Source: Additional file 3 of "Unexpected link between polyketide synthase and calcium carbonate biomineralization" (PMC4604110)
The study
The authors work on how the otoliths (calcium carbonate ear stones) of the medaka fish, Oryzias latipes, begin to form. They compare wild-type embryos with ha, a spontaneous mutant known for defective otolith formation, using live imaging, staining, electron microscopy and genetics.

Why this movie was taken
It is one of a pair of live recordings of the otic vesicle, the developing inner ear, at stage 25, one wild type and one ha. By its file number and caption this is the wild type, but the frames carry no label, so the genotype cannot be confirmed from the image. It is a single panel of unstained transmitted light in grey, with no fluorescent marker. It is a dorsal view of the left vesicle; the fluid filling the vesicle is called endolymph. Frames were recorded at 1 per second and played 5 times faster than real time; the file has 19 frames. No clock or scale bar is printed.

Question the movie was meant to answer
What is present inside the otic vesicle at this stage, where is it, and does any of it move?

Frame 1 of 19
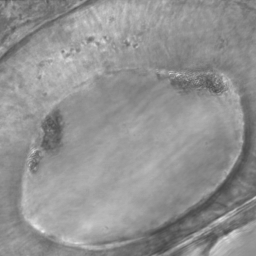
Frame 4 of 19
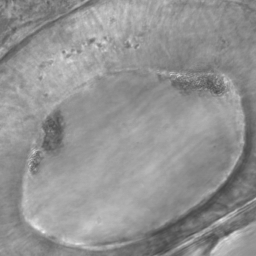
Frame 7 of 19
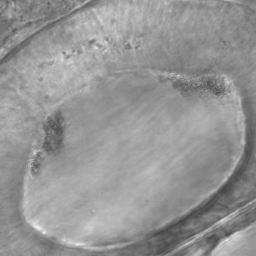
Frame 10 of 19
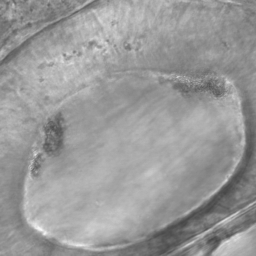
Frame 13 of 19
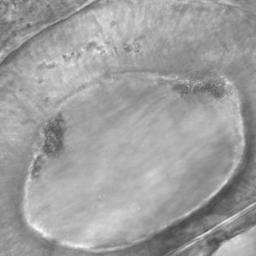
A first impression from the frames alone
Loose granular masses already held as rigid sheets before any compact otolith is visible. Frames: each mass is a broad carpet of fine granules. The elongated one runs along roughly a quarter of the vesicle's long axis. Masses and grain shift with the tissue, with no granule-by-granule jiggling detected at 1 s sampling, while endolymph particles move much farther. Established: in zebrafish, early otoliths grow as compact bodies from precursors captured on a few tether cilia. Inference: medaka may first gather many granules on a wide sticky or ciliated patch, cross-linked by matrix, and compact them later. Holding in place would then be separable from compaction or mineralization, which gives the ha comparison a specific step to test.

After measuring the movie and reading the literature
Young medaka ear stones are wall-held granular clumps
In one recorded embryo, two dark granular masses on the inner-ear wall move with the wall while free particles wander, but the paper already identifies such masses as the forming ear stones, built from coalescing globules.

Missing tests come first. There is one wild-type movie, without z-stack, mineral stain, high-speed frames or later time points, so attachment, mineral content and later compaction cannot be tested here.

The first reader saw correctly. Two dark granular masses (2 of 2, one vesicle) sit on the inner wall at the ends of the thick epithelium in all 19 frames, with a small patch beside the left one. They span about 0.23 and 0.19 of the vesicle's long axis.

They move with the wall. Both drift about 6 pixels, as the tissue does. Over 18 intervals, blocks of grain scatter by a median of 0.07 pixel (left) and 0.14 (right), against 0.11-0.22 for walls and 0.19 for epithelial vacuoles. Adding 0.25 pixel of artificial jiggle worsened the match in 18 of 18 intervals for both. Free lumen particles meanwhile step several pixels per second.

Some measurements cut the other way. The right mass exceeded every tissue value in 1 of 18 intervals (0.33 pixel), and its overall loss of correlation would allow jiggle of about 0.3 pixel; the left allows about 0.2. Its transient residual is also above the wall's. Focus drift may explain this, but 'rigid' means only 'no grain motion above about 0.2-0.3 pixel between seconds'.

The ha movie has no such mass at either end by eye. This matches the mutant's failure to make otoliths, but leaves no held mass in which holding could be separated from compaction.

The interpretation goes too far. The caption of this movie says seeding particles are floating and 'otoliths are already mineralized'. Electron micrographs at the same stage show growing otoliths as heaps of fusing globules beside the epithelium, which explains the grain. Rescued chimeras at stage 25+ show lobed otoliths, once in two pieces. Using that figure's scale, the masses here are roughly 11 and 14 um, against 12 and 16 um plotted. Granular wall patches are already marked at stage 24 in wild type and in the cilia-paralysed ktu mutant. The paper also states that medaka cilia are under 1 um, that kinocilia were not identified and that motile cilia are dispensable.

Separating holding from mineralization is known in zebrafish: Otogelin mutants mineralize an untethered stone, and embryos lacking cilia can still tether precursors to hair cells.

What is left as new is a bound on grain motion in one embryo, expected of a coalesced clump. Seen: masses, co-movement, wandering particles. Untested: a sticky sheet, matrix cross-linking, compaction order. The biology is in the source paper.

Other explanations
(1) A separate unmineralized stage in which granules gather on a broad sticky or ciliated patch and compact later (about 8%). For: coarse grain, breadth, st. 24 patches, smooth compact otoliths at st. 30, cilia under 1 um and kinocilia not identified. Against: authors call them mineralized otoliths; TEM shows fused globules, not separate granules on a sheet. Needed tests, none possible here: mineral stain or polarised light, follow-up over hours, TEM of the interface.
(2) A compact core outside the focal plane under loose grains (about 20%, compatible with the best explanation). For: TEM heaps include larger rounded bodies. Needs a z-stack, not available.
(3) Loose grains with small motion below about 0.2-0.3 px (about 10%). For: right mass decorrelates more than walls and jumps in 1 of 18 intervals. Against: no interval-to-interval grain drift; focus drift explains the extra loss equally well.
(4) Pigment, debris or cell inclusions (under 3%). Against: lumen side, two expected poles.
(5) Compression hides motion (under 5%). Against: free particles resolved in the same file.
(6) Swapped files (under 3%). Against: masses here, none in ha, as captions state.

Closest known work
PMC4604110 (source, opened): nearest. Same movie, masses named as otoliths, globules coalescing near the macula, motile cilia dispensable; lacks any motion measurement. Left as new: only the bound on grain motion, in 1 embryo.
PMC4360185 (opened, passages): zebrafish; clusters of precursor particles tether to kinocilia tips; Otogelin mutants mineralize an untethered stone, alpha-Tectorin mutants lose tethering later, so holding and mineralization are already separable. Differs: species, kinocilia.
PMC3555896 (opened, abstract): zebrafish without cilia can still tether precursors to the apical surface of hair cells. Differs: species.
PMC6531356 (opened, passages): zebrafish pks1 mutants lack otoliths; nucleation distinguished from mineralization. Differs: no granular-mass motion in the passages read.

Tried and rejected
First tracking script failed on a library argument; a heavier affine version gave no output. First block test used 4 of 18 intervals; repeated on all 18 with drift-following boxes, which forced two corrections: the right mass exceeds tissue in 1 of 18 intervals, and the jiggle ceiling is about 0.3 px, not 0.25, for that mass. The by-eye particle link was replaced by automatic linking. Slow grain change as remodelling: rejected, tissue changes too. A darkness-plus-grain mask also picked up walls and shading in both movies, so absence in ha rests on eye inspection.

